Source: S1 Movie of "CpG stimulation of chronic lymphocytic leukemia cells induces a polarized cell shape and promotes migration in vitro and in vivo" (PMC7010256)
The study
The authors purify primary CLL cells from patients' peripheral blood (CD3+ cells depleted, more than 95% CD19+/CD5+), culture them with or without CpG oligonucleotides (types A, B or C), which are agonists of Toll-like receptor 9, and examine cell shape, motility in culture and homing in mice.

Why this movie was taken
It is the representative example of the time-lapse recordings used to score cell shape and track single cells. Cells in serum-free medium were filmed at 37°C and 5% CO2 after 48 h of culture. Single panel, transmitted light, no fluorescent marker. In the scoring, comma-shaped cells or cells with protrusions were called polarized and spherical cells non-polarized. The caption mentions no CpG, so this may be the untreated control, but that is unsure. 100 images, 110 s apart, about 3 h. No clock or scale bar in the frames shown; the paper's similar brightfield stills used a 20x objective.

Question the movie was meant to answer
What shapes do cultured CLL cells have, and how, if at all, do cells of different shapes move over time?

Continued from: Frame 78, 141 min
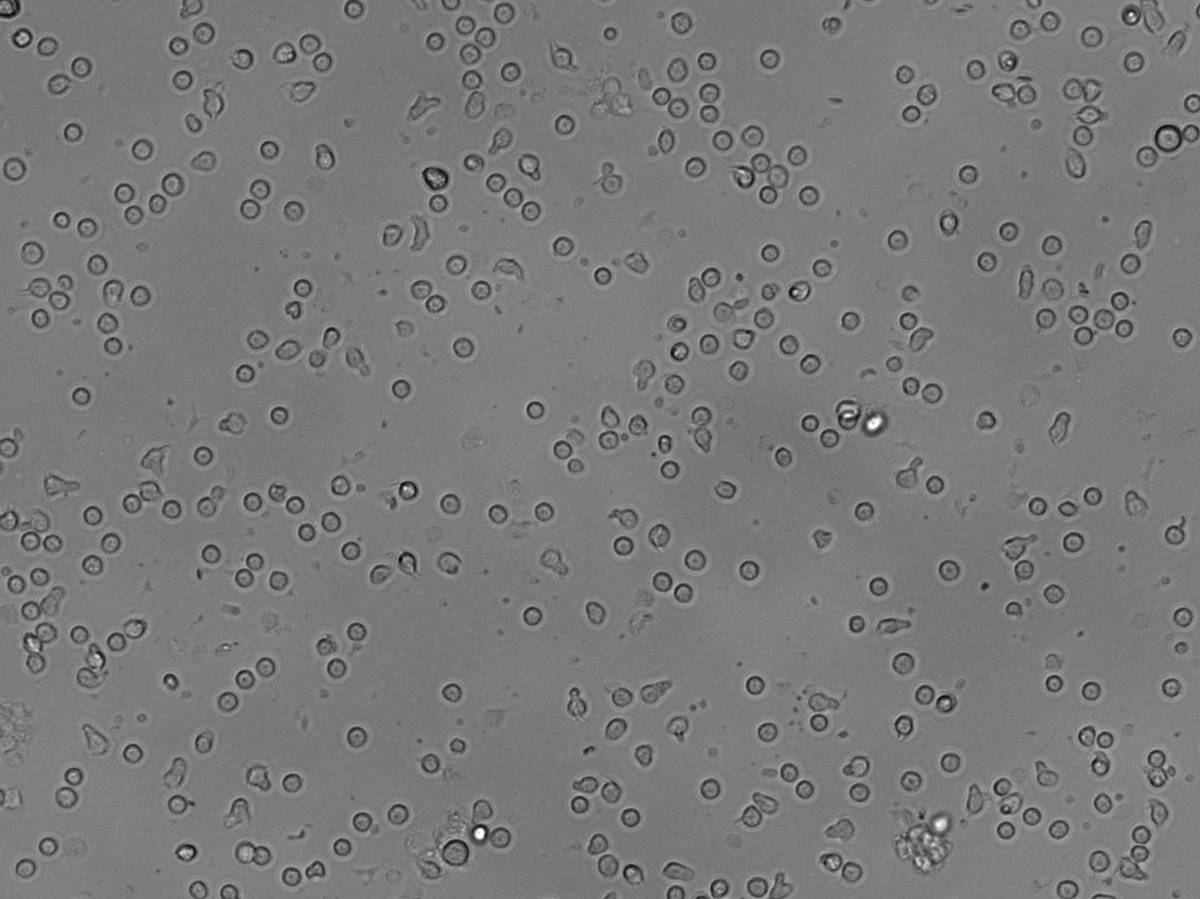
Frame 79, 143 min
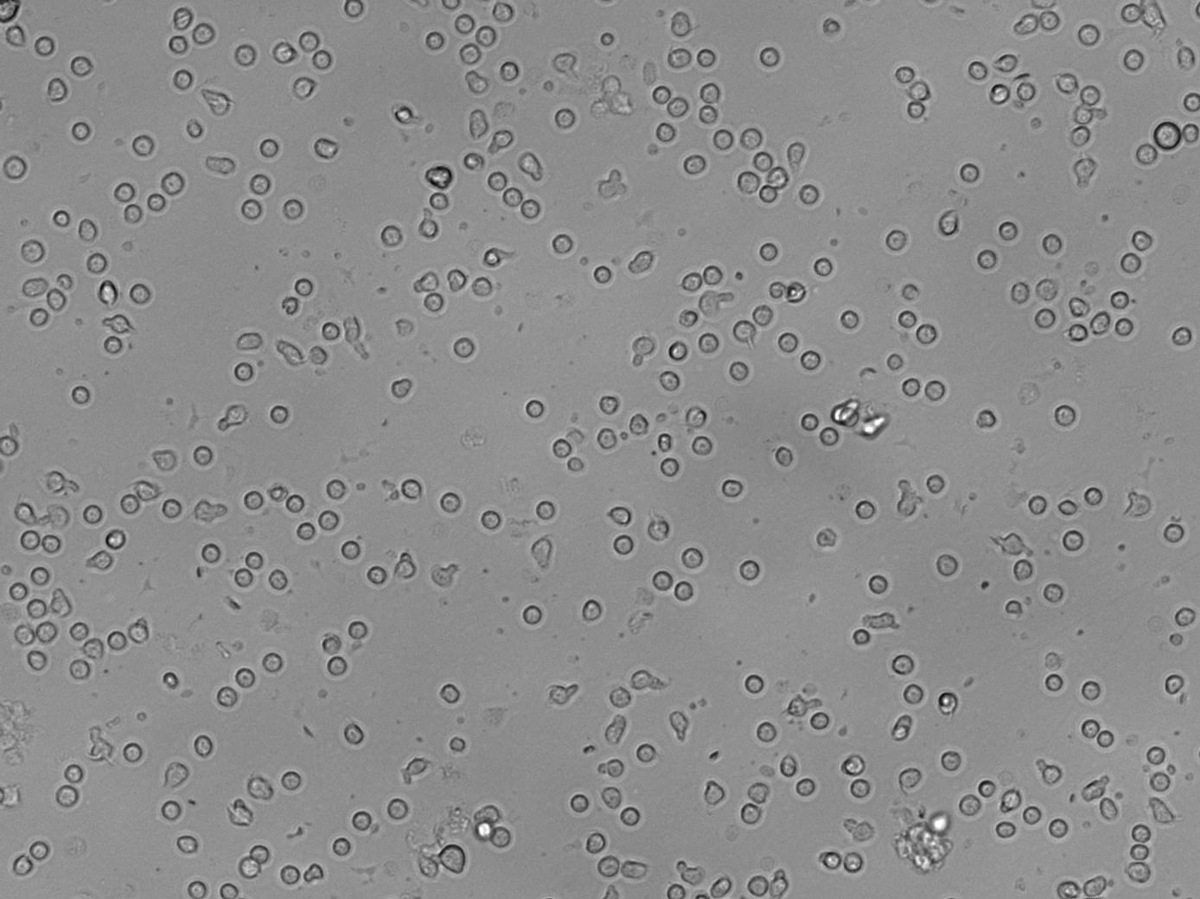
Contraction at the rear and loss of polarity are happening side by side, giving cells either a short advance or a return to rest. Near the centre, a cell with a stalked knob advances just over one diameter with the knob trailing. A pale cell among the spheres above it shifts under a diameter, trailing a finger-like end. Both fit a uropod hauled forward by myosin.

Other axes fail. A pear-shaped cell touching a sphere loses its taper and rounds almost in place as the two separate, and a spindle farther right collapses into a sphere near one end, so rounding needs no contact. Below the centre, a cell swaps a short point for a thin process on the opposite side but moves less than half a diameter.

To the right, an elongated cell advances on a small sphere, which ends nearly a diameter away, still round; it was probably nudged, though crawling is possible. The large cell becomes pear-shaped with little travel. Most isolated spheres stay put.

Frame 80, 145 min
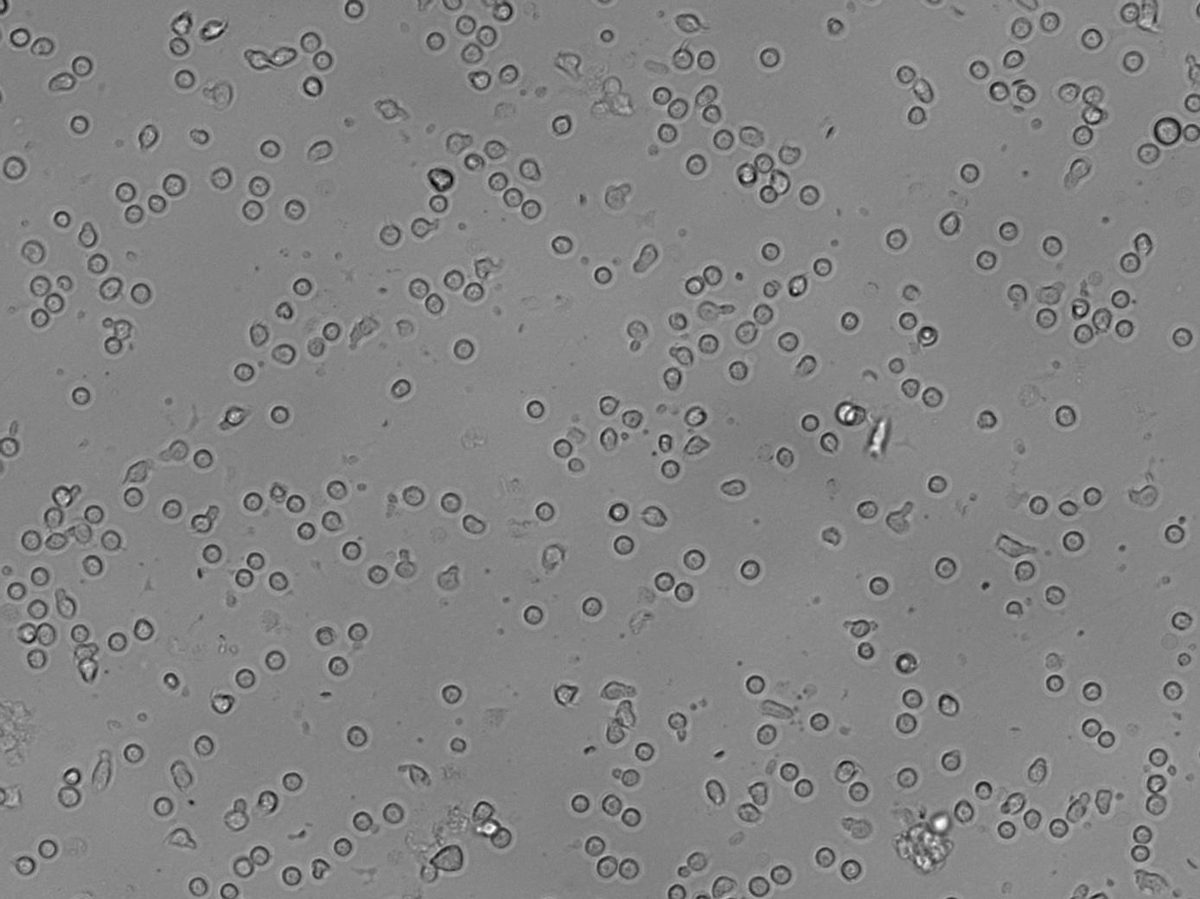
Several resting cells around the centre break symmetry at once, each almost in place, so polarization again precedes travel. The dark-rimmed sphere in the upper group grows a knob, a sphere to its right becomes oval and pointed, two in the group below taper, and an isolated cell stretches. Because the last touches no neighbour, contact is not required; local actin assembly or a weakened cortex could act in each cell independently.

Other cells lose their axis. The sphere with a finger-like process retracts it, one with a short point rounds, and a knobbed cell lower down becomes compact, all with little travel.

Established axes do carry cells. The stalked-knob cell advances nearly a diameter with its knob following, and the two-lobed cell at right moves about a diameter, narrow end trailing. By contrast, the cell below centre shifts more than half a diameter toward its thin process, so that process was probably leading. Many isolated spheres stay put.

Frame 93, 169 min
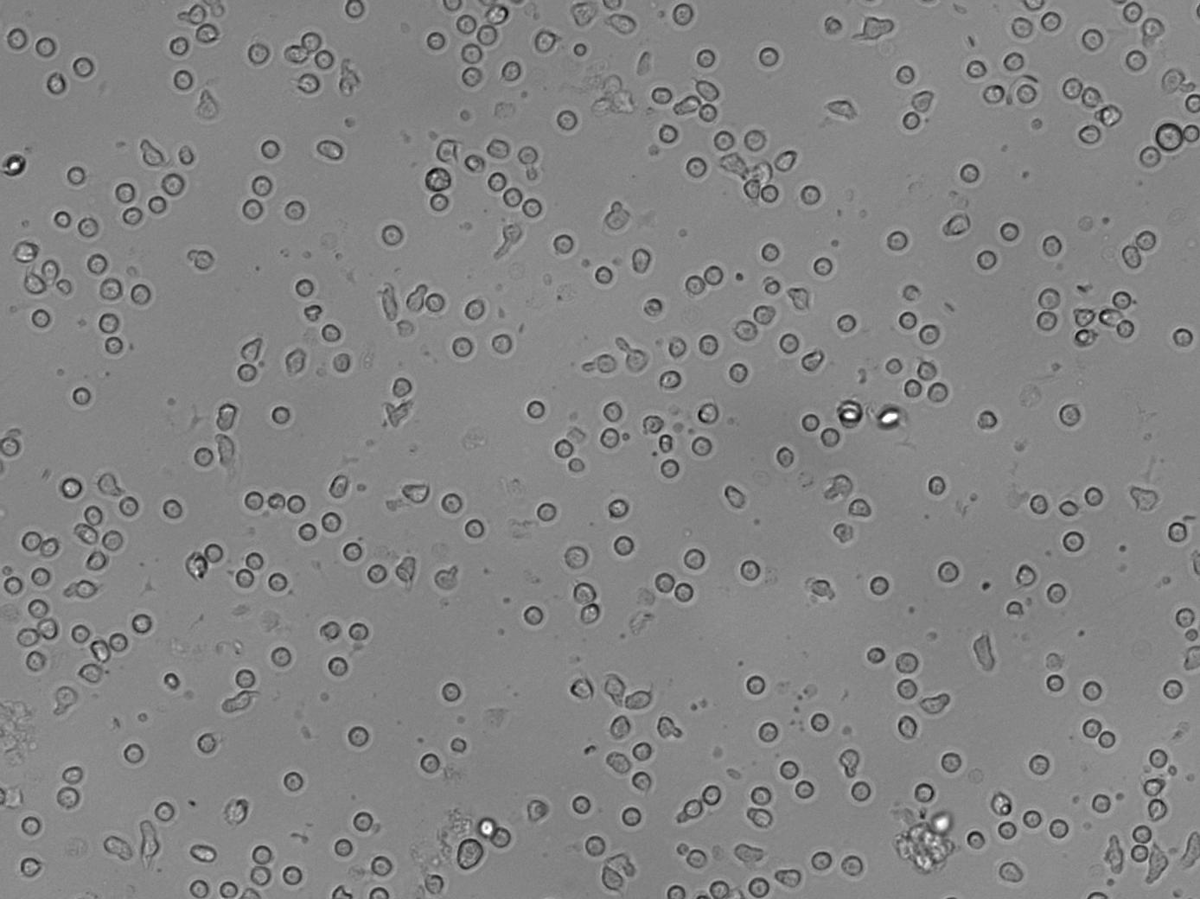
The difference between polarized cells now lies in how long they hold one direction. On the right, a spindle-shaped cell passes a resting sphere and crawls steadily into open ground, ending about five diameters away. Below it, the elongated cell that had reached a small sphere apparently loops under and past that sphere, which ends close to where it was, then turns back by 165 min, so its long path gives only two to three diameters of net travel. Probably both have traction, but only the first keeps a stable front.

Other cells stop or never start. Right of centre, a knobbed cell rounds a resting sphere and travels more than three diameters by 158 min, then only remodels. That sphere polarizes by 161 min and stays polarized without leaving. The dark sphere near the centre likewise deforms from 148 min but is round again in place by 169 min.

The large cell ends less than its own diameter away. Its former companion has gone by about 152 min, yet the large cell still puts out a narrow lobe at 156 min, so its shape changes do not depend on that neighbour. Many isolated spheres stay put.

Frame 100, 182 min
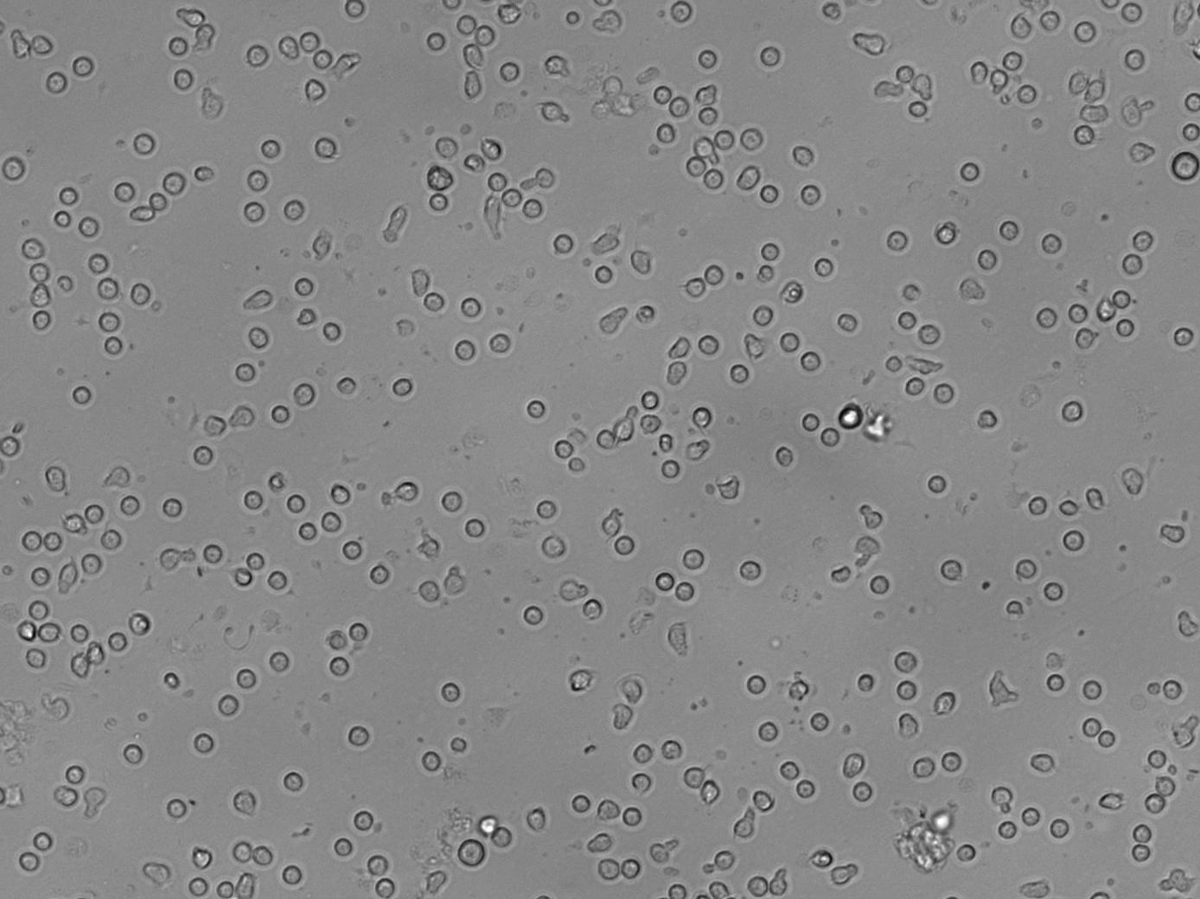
Traction and a stable axis still set how far a polarized cell gets, and one cell can gain or lose persistence. Right of the central resting spheres, the cell that had looped round the small sphere, now ragged, crawls over four diameters, mostly after 172 min. It forks and re-forms on the way and is nearly round, with short spikes, by 182 min. Another cell leaves the pair below the centre and travels over three diameters with its narrow end trailing, slowing after 178 min.

The long-travelling spindle on the right goes on for a couple of diameters, then slows after 176 min and becomes three-pointed, probably because fronts compete after its single axis is lost. A tailed cell near it reshapes in place. Above the centre, a cell rounds and repolarizes without leaving.

A lobed cell squeezes past a sphere while the small cell ahead shifts over a diameter, perhaps pushed. The large cell rests, whereas the large sphere at upper right shifts about its own diameter, mostly after 178 min, looking round in every view.

After three hours, about three quarters of the places held by clear spheres at the start still hold a sphere, so polarity accompanies most long journeys but is not sufficient for one. Without a known control, the cause of this motility remains open.

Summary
These leukemic B cells move when they break their symmetry, gain traction and keep one axis; probably actin or pressure pushes out a front while myosin gathers the rear. About two thirds of the cells are spheres and about a fifth clearly polarized, and this mix hardly changes over three hours although individuals keep switching. By 18 min most traced spheres have moved less than a tenth of a diameter and the dead ghosts hold their places, so bulk flow is not carrying the cells; polarized cells have typically moved about half a diameter, and roughly one in seven more than two. Shape is a passing state: cells round up within one 110 s interval (20 min), and spheres polarize, sometimes failing within minutes (106-112 min). Polarized cells often only remodel in place (72-92 min). The longest runs checked frame by frame reach about eight diameters in 25 min, both early (2-28 min) and late (119-145 min), and came from cells that held a direction; one of these later looped back, then ran again (145-182 min). Cell clumps came apart (112-132 min), and polarization also occurred without contact (134, 145 min).

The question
The movie answers this largely. It shows two main shapes, smooth spheres and comma-shaped, knobbed or elongated cells (0, 68, 182 min). Polarized cells move about a third of a diameter per 110 s frame, round ones less than a tenth. Of 72 cells traced throughout and round in over 95% of views, 70 stayed within one diameter. Polarity is not sufficient: nearly half of polarized cells are within half a diameter of their position 18 min later. Shape predicts movement only moment by moment, since cells change class (20, 44, 110 min). These are automated estimates, because identities blur when cells touch. It leaves open absolute speeds, as there is no scale bar; brief polarization of apparently round movers; and any CpG effect, because treatment is unknown.

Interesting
1. Some spheres are briefly rounded movers, whereas others stay round and still for three hours. These could be distinct subsets or one population with rare switching. Switching is clear; subsets are a guess. Filming every 5-10 s, tracking for longer and then staining tracked cells for viability and activation or adhesion markers would test this.

2. Among clearly moving, asymmetric polarized cells, the narrow end trails in about 70% of views and leads in about 10%, and a few cells appear to reverse. Most knobs are therefore probably uropods, some leading protrusions, and front and rear machinery might exchange sides. I am fairly sure of the motion, unsure of the mechanism. Imaging F-actin, myosin and a uropod marker such as CD44 live, with ROCK or Arp2/3 inhibition, would test this; in CLL-derived cell lines, ROCK inhibition causes elongated, adherent shapes, probably through poor uropod detachment (PMC9763939).

3. Large, dark-rimmed cells behave differently. One travels many diameters, apparently behind its own narrow lobes (55, 97 min), and ends beside debris; a second deforms without leaving; a third, at upper right, shifts more than five of its own diameters from 68 to 182 min while always looking round and its neighbours stay put. They could be enlarged CLL cells or rare contaminating monocytes, and the third may be loosely attached and carried passively. Travel is clear; identity, the third cell's mode of movement and any attraction to debris are guesses. CD19/CD5/CD14 staining after tracking, and adding dead cells, would test these.

